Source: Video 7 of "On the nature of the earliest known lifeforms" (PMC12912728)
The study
The authors turned a Gram-positive bacterium, Exiguobacterium strain-Molly, isolated from freshwater springs within the Dead Sea, into wall-less protoplasts called EM-P. They grow these under salty conditions meant to resemble early-Earth coastal water (half-strength tryptic soy broth with 7% Dead Sea Salt, 30 °C), follow their life cycle and compare their shapes with Archaean microfossils.

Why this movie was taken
It belongs to a group of similar movies (Videos 5-9) following EM-P cells that reproduce by way of hollow intracellular vesicles, a mode the authors had described in earlier work. It is a single grey-scale panel with no colour markers or labels; it looks like phase contrast, the paper's routine method for these cells, but the caption does not name the method. The age of the culture, frame interval and total duration are not stated and no clock is printed. The scale bar is given as 5 mm, almost certainly a misprint for 5 µm (the caption of Video 5 says 5 µm).

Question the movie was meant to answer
How do EM-P cells, their contents and the material around them look and behave over the recording?

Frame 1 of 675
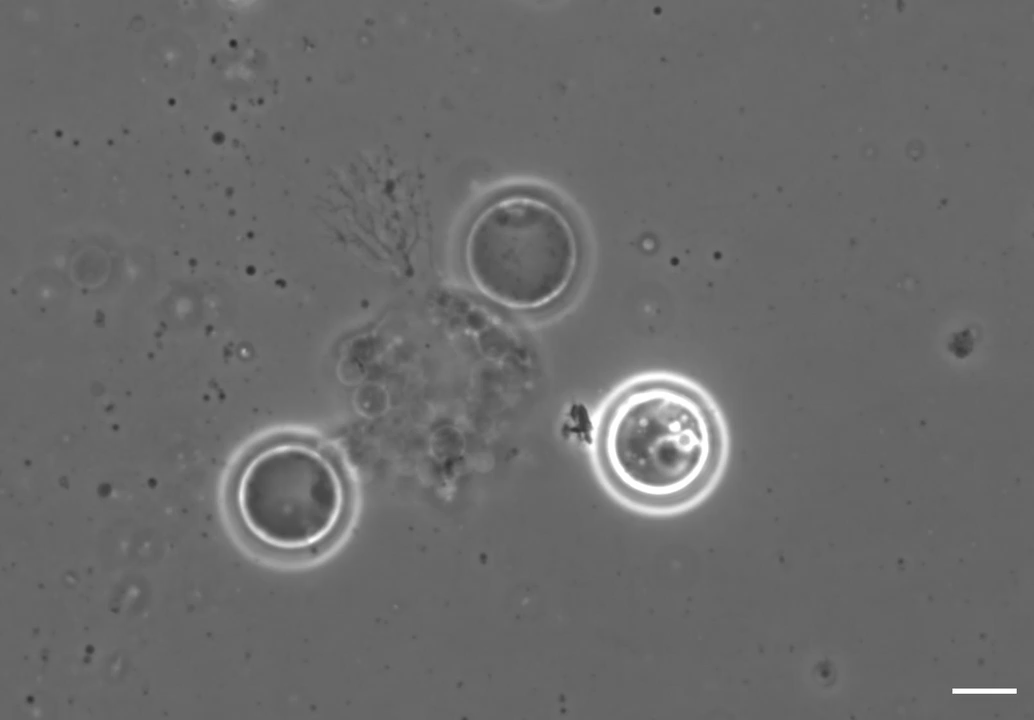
The system is a group of EM-P protoplasts, bacteria that have lost their cell wall. Without a wall to set a rod shape, each cell is bounded only by its membrane, and tension with internal pressure rounds it into a sphere; salts in the medium help limit osmotic swelling. In the authors' earlier work, such cells formed hollow intracellular vesicles by inward folding of the membrane, daughter cells developed in connection with them, and rupture of the cell or vesicle released the daughters (PMC10963365). The movie asks how cells, contents and surrounding material behave.

Three intact spheres, about 8 µm across if the bar is 5 µm, surround a loose mass. (The same cell spans 1.25 bars in Video 5 but nearly 1.8 here, so absolute sizes are uncertain by about 40%.) One has strong phase contrast and holds several rounded inclusions, suggesting dense cytoplasm enclosing vesicles. The other two have paler, nearly uniform interiors with a small pocket or dark patch against the membrane, so they may be dilute or mostly occupied by one large vesicle.

The central mass has no continuous boundary and contains membrane-bound vesicles among granular material. It is what remains of a single large cell: Videos 5 and 6, which show this same field earlier, have it as one vesicle-filled body whose envelope is already open on one side. The branched tuft of fine filaments beside it comes from the same cell, because in Video 6 these threads lengthen from the envelope's edge as the remnant draws away; whether they are bare membrane or strings of daughters is unclear. The scattered dark granules could be small daughters or debris. A single frame shows no motion.

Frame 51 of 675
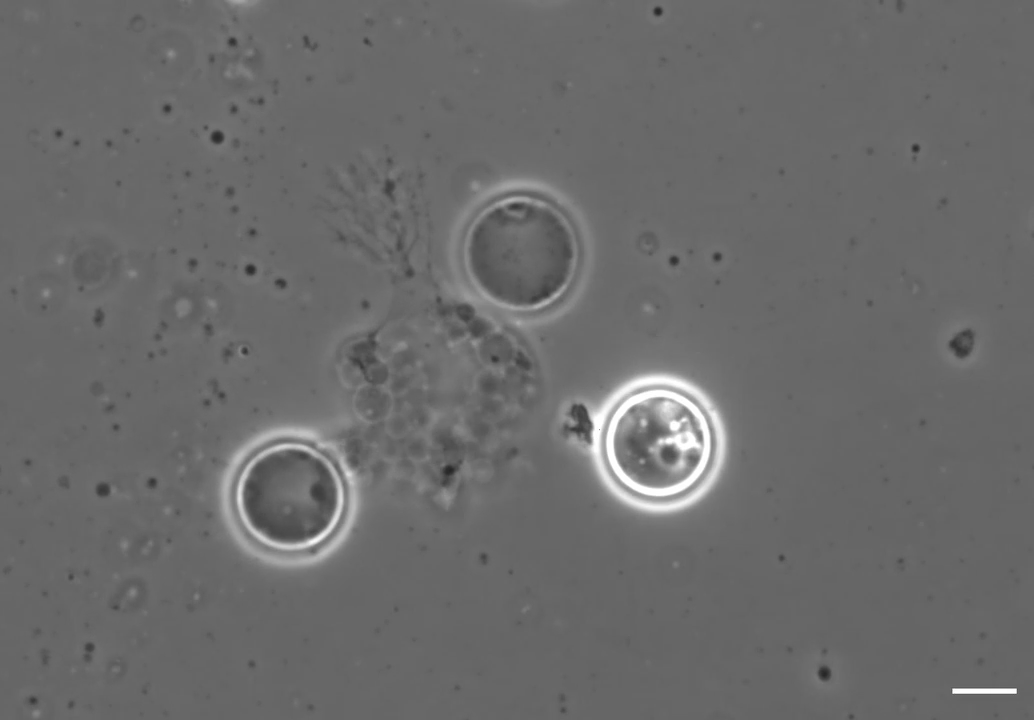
The protoplasts hold steady over this interval: all three keep their size, round outline and position, with no swelling, budding or lysis. The vesicle cluster only creeps, by 0.3-0.5 µm away from the tuft, and loose granules show no net drift until the last few frames. The abrupt late change in contrast affects cells and distant debris together, so it is a refocus, not a physiological response.

The new focal plane does reveal more of the central mass. It is largely a cluster of closely packed, membrane-bound vesicles, many about 1.5-3 µm across, with a faint curved edge along part of one side. That is what a large cell would leave after filling with vesicles and losing much of its outer membrane, as the earlier Videos 5 and 6 of this field indicate. The vesicles' pale interiors suggest little dense cytoplasm, while dark bodies between or on them could be cytoplasmic remnants or small daughters.

Thin strands appear to link the filament tuft to this cluster, as expected from their shared origin. In the paler cells, dense material still lies against the membrane, consistent with a large hollow interior.

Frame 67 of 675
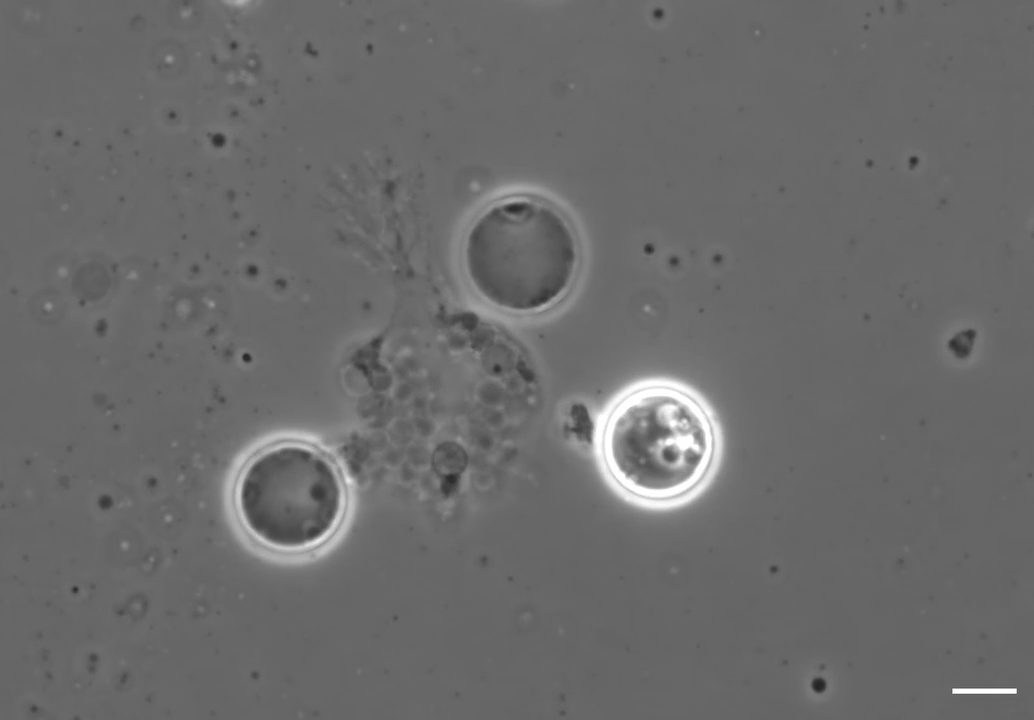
The vesicle cluster has started to move: its arc, the vesicles opposite and its lower end shift about 0.6-0.75 µm away from the tuft, several times faster per frame than before. Suspended granules now drift the same way by a roughly similar distance, while the three protoplasts and the tuft base stay put. A gentle flow is therefore probably carrying everything not stuck to the glass. It began as the focus was changed, so handling of the sample or contact with the objective may have set it off.

The protoplasts stay round, about 8 µm across, so their membranes show no sign of rupture or net swelling. The dense cell's inclusions look slightly rearranged, but the focal plane also shifted, so I would not call that movement or fusion.

The new plane shows that the vesicle mass is three-dimensional. Some vesicles sharpen as others and the filament tuft fade, so they lie at different heights, as expected if they once packed a spherical cell. One vesicle near the cluster's lower margin, nearly 3 µm across, now has a crisp membrane with a dark body against it; it was already there as a blur, so it did not form now. The dark body could be a daughter or leftover cytoplasm.

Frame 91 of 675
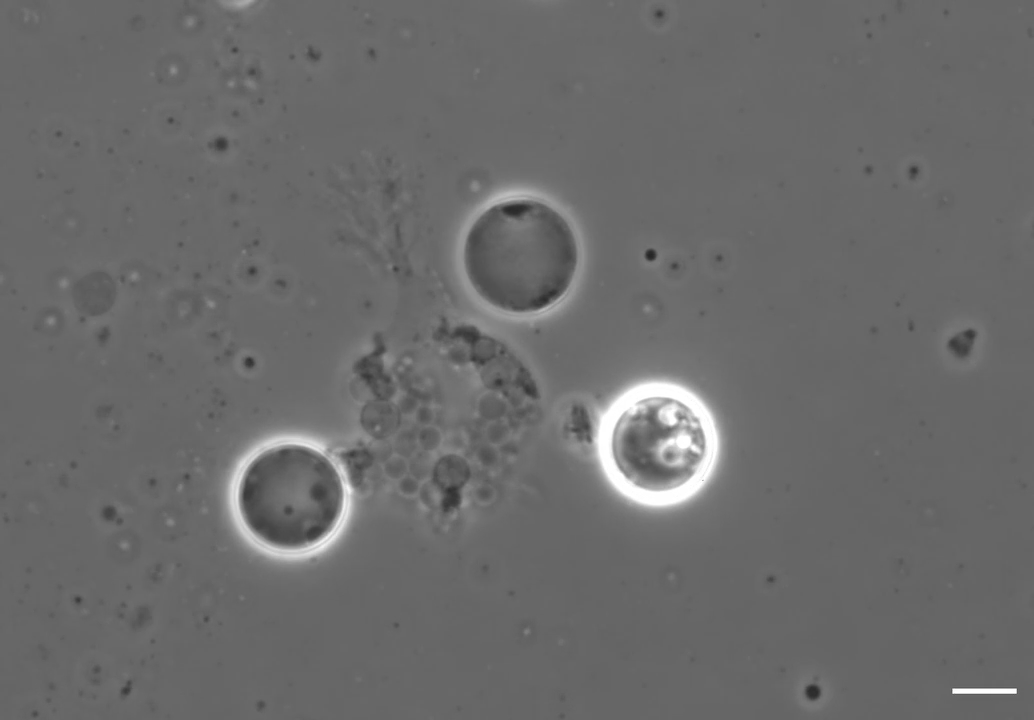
The vesicle cluster keeps moving away from the tuft, by about another 0.8-1.1 µm, and a gap opens between its margin and the pale cell near the tuft. The vesicles stay grouped, so they are probably held by shared membrane or adhesion. Loose granules drift the same way by about 0.5-0.6 µm, less than the cluster, so flow probably contributes but may not be the whole cause. The intact protoplasts keep their places and round outlines, with no budding or rupture. The two paler discs look slightly wider, but this accompanies a gradual focus change and does not show osmotic swelling.

The new plane clarifies how their contents are arranged. In the pale cell nearest the filament tuft, dense material forms a thin cap against the membrane, probably cytoplasm squeezed aside by a large hollow vesicle. The other pale cell shows several small dark bodies, which could be daughters or cytoplasmic remnants.

The cluster's vesicles are sharper, and dense material now follows a smooth arc along its margin facing the pale cell. That resembles a surviving piece of mother-cell envelope lined with cytoplasm, as expected if one large cell packed with vesicles broke open.

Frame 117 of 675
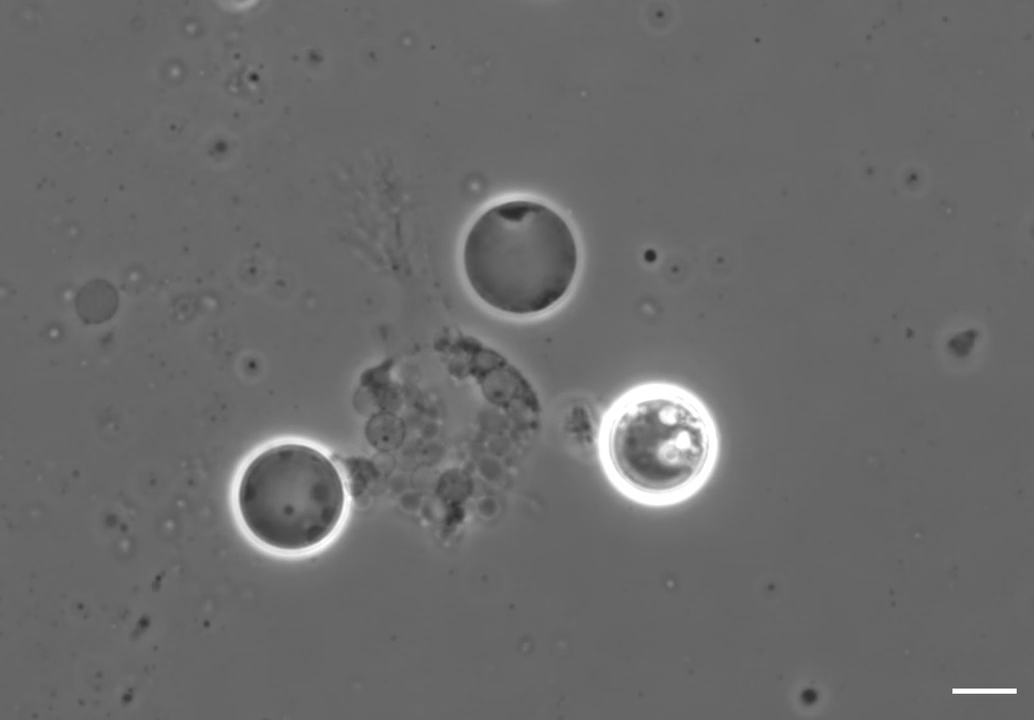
The vesicle cluster keeps moving as a unit. Vesicles along its curved margin, inside it and at its lower end all shift about 1 µm away from the pale cell near the tuft, while the three intact protoplasts stay put. The vesicles keep their arrangement, so shared membrane or adhesion probably holds them together. Loose granules drift the same way by only about 0.4 µm, less than half as far, so the flow is fading while the cluster holds its pace; stronger flow at its height or relaxation of the remnant could contribute. The filament tuft hardly follows, so any strands linking the two must be slack or stretchy, or may not be attached.

As focus changes, the margin resolves as a continuous arc of dense material enclosing vesicles up to about 3 µm wide, as expected of cytoplasm left between vesicles under a mother-cell envelope. One vesicle opposite shows a small dark body, probably the spot that looked bright before refocusing, so it did not form now. It could be a daughter inside the vesicle or trapped cytoplasm; no release or division is visible.

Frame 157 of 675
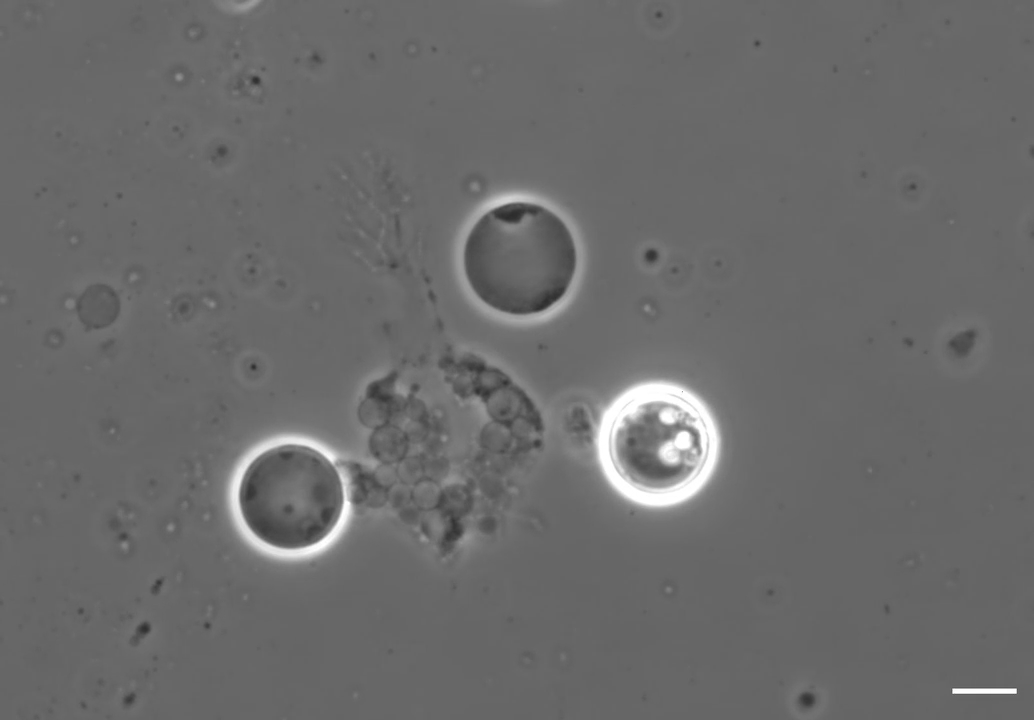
The vesicle cluster keeps sliding gradually away from the pale protoplast near the tuft, by another 1-1.4 µm, and its parts still move together: the dense arc, the large vesicles opposite and the lower tip all shift with little rearrangement. The clump wedged against the other pale cell moves less, so it may be adhering there. Many loose granules drift only a few tenths of a micrometre, so uniform flow alone does not explain the movement; relaxation of the remnant or stronger flow at its height could contribute.

A beaded strand now runs from the base of the nearly stationary tuft to the upper end of the arc. Refocusing probably revealed it, but its continuity makes real attachment more likely than I allowed last time. Its beads could be small daughters in a chain or pearling, the breakup of a thin membrane tube into swellings under tension.

The three intact protoplasts stay round and in place, with no visible division or release.

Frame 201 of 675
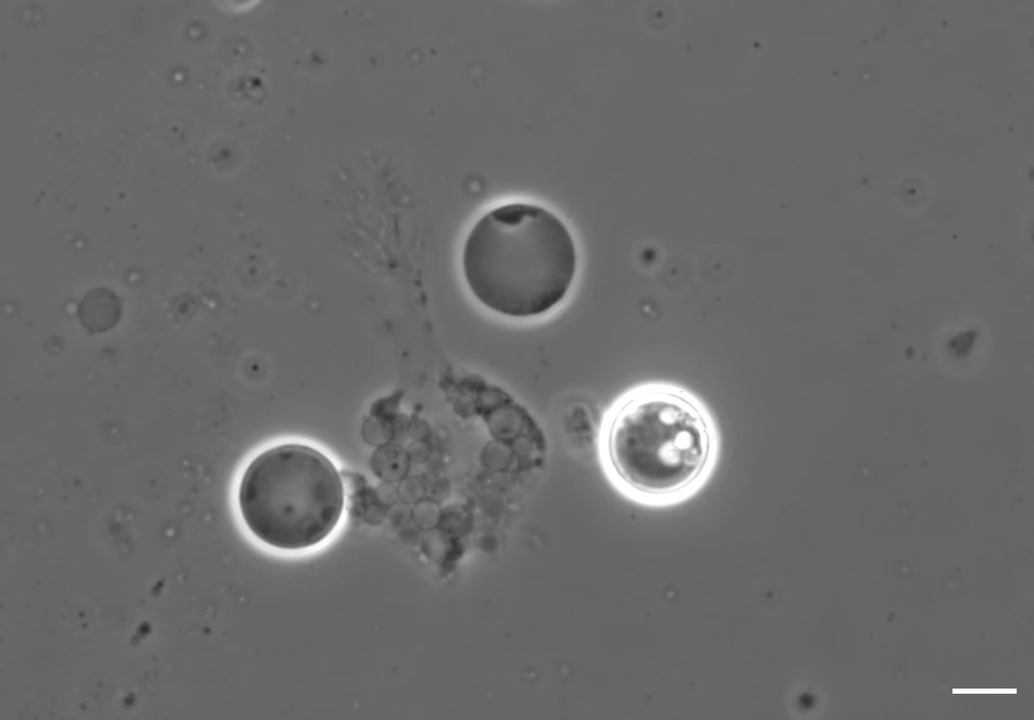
The vesicle cluster keeps sliding away from the pale protoplast near the tuft, by roughly another 1.2-1.5 µm, with its arc, opposite vesicles and lower tip moving together. The clump beside the other pale cell now moves almost as far along that cell's edge, so it is less firmly adherent than I suggested. A granule just outside the arc also seems to shift this way, favouring local flow, though distant granules barely move.

The tuft base stays put while the beaded strand straightens and the cluster retreats, as expected of a stretching tether; this strengthens the case for attachment.

In one large vesicle opposite the arc, a dark body becomes distinct, partly through focus, and changes position relative to the membrane. It is probably jiggling by Brownian motion in a fluid lumen, rather than being trapped cytoplasm; whether it is a living daughter remains unknown. The three intact protoplasts remain stable.

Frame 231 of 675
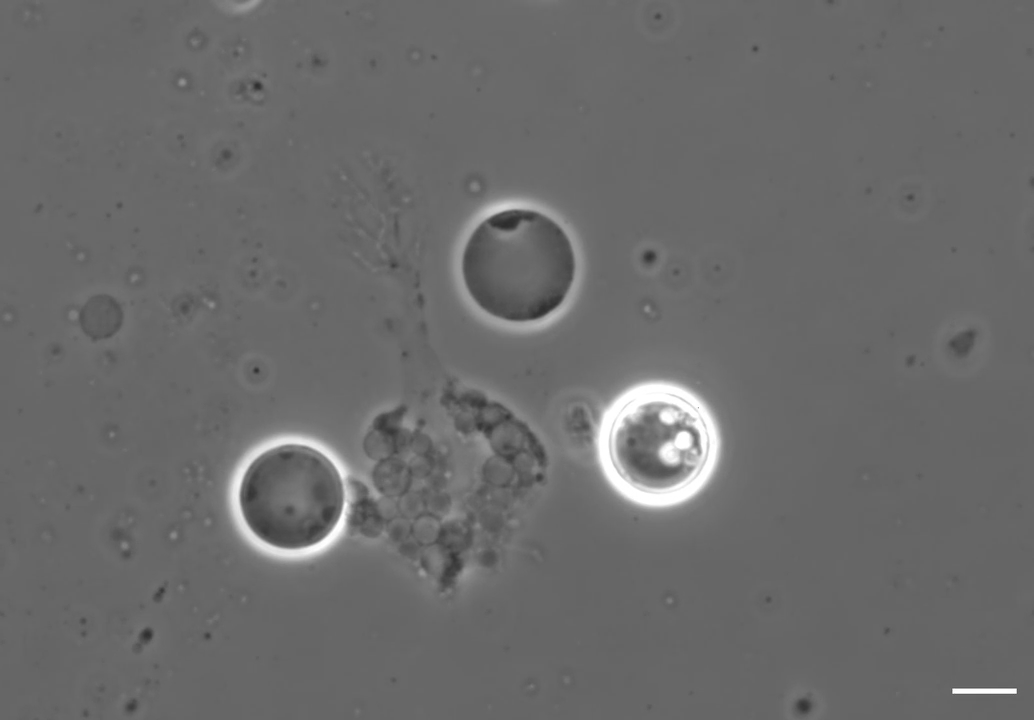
The slow drift now includes an intact protoplast: the pale cell near the tuft moves about 0.4-0.5 µm the same way as the vesicle cluster, keeping its round outline and its cytoplasmic cap. A small, pale free disc on the far side of the tuft and loose granules on both sides of the field move by a similar amount, about twice as fast per frame as in the last interval, while the other two protoplasts stay put. A renewed pulse of flow carrying loosely attached bodies therefore seems likelier than relaxation of the remnant alone, with the stationary cells probably better stuck to the glass.

The cluster slides about 1.2-1.4 µm more, largely intact and further than the granules, while the tuft base stays fixed, so the gap between them widens to roughly 10 µm. Beads near the tuft barely move; the extension lies in the fainter strand closer to the cluster. A membrane tether fed with lipid from the cluster would behave this way, but this is a guess.

The dark body in the large vesicle shifts, then fades from view, fitting free jiggling out of focus rather than release.

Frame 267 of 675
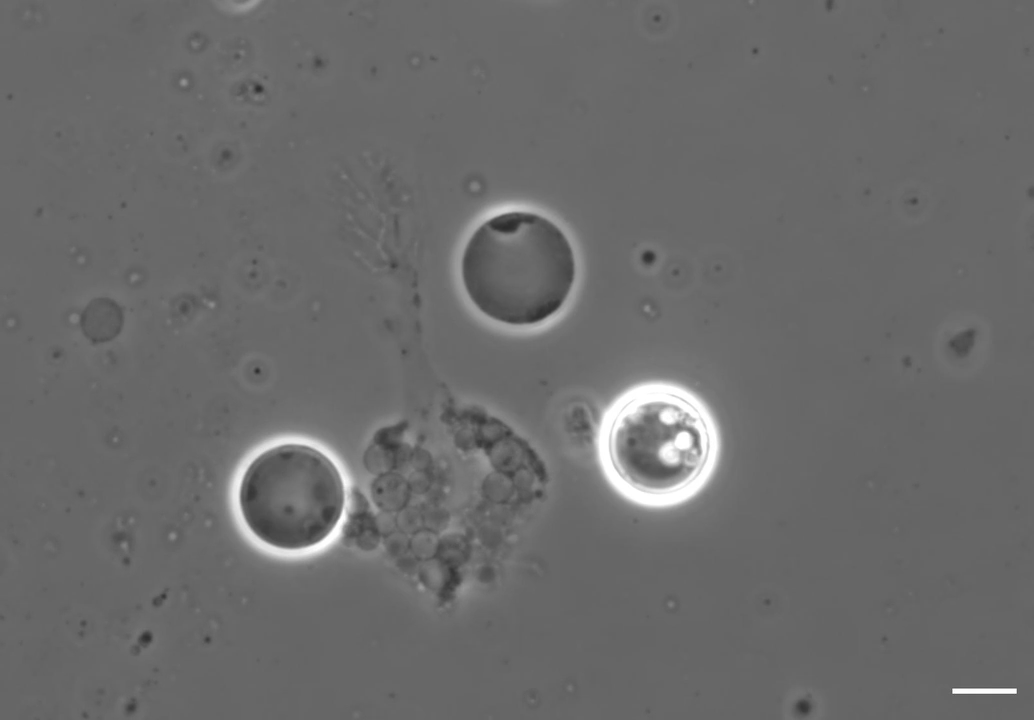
The vesicle cluster keeps sliding as one body, another 1.1-1.3 µm away from the tuft, with the arc, the opposite vesicles and the lower tip keeping pace and the clump along the neighbouring pale cell only slightly behind. The flow has eased: loose granules and the pale disc drift only 0.2-0.3 µm, less than half their last rate per frame, whereas the cluster slows by only about a fifth. Drag from flow at the granules' height therefore explains less of its motion than I suggested; stronger flow at another height, or sliding of this larger body along the glass, could add to it. The tuft base and nearby beads stay fixed while the faint lower strand lengthens, as expected of a soft membrane tether drawing in lipid, though its composition is unknown.

The body in the large vesicle opposite the arc reappears, first as a bright spot and later as a dark one in a different position. It therefore was not released: it probably moves up and down through the focal plane in a fluid lumen. Brownian motion suffices, so this says nothing about viability.

The pale protoplast near the tuft drifts only about 0.2 µm; all three remain round and intact.

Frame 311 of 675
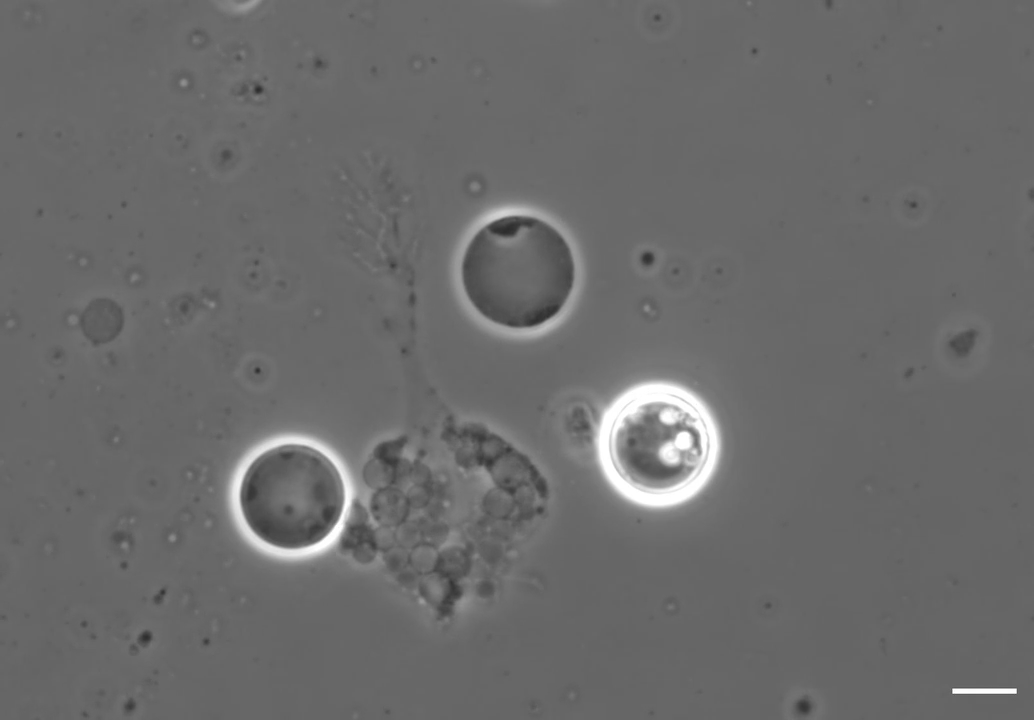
The wall-less remnant keeps travelling as a coherent vesicle cluster, about another 1.1-1.4 µm away from the tuft, with the clump along the neighbouring pale cell slightly behind. Per frame it moves about a fifth slower. Loose granules and the pale disc have almost stopped, drifting about 0.1 µm or less, so bulk flow at their height can no longer be the main driver. The cluster may be sliding along the glass under its own weight if the slide is slightly tilted, or feel flow at another height; nothing here decides between them. The arc and the opposite vesicles also separate by roughly 0.15 µm, hinting at a little yielding in the soft material between them; the vesicles themselves remain intact.

The tuft base and the beads below it stay almost fixed while the faint strand next to the arc lengthens by more than 1 µm. This end seems to widen toward the cluster, so part of the link may be a thin membrane sheet or funnel rather than the single tether I proposed.

The pale protoplast near the tuft drifts about 0.3 µm, while the other two stay put. All three keep their shape and contents, with no visible division or release.

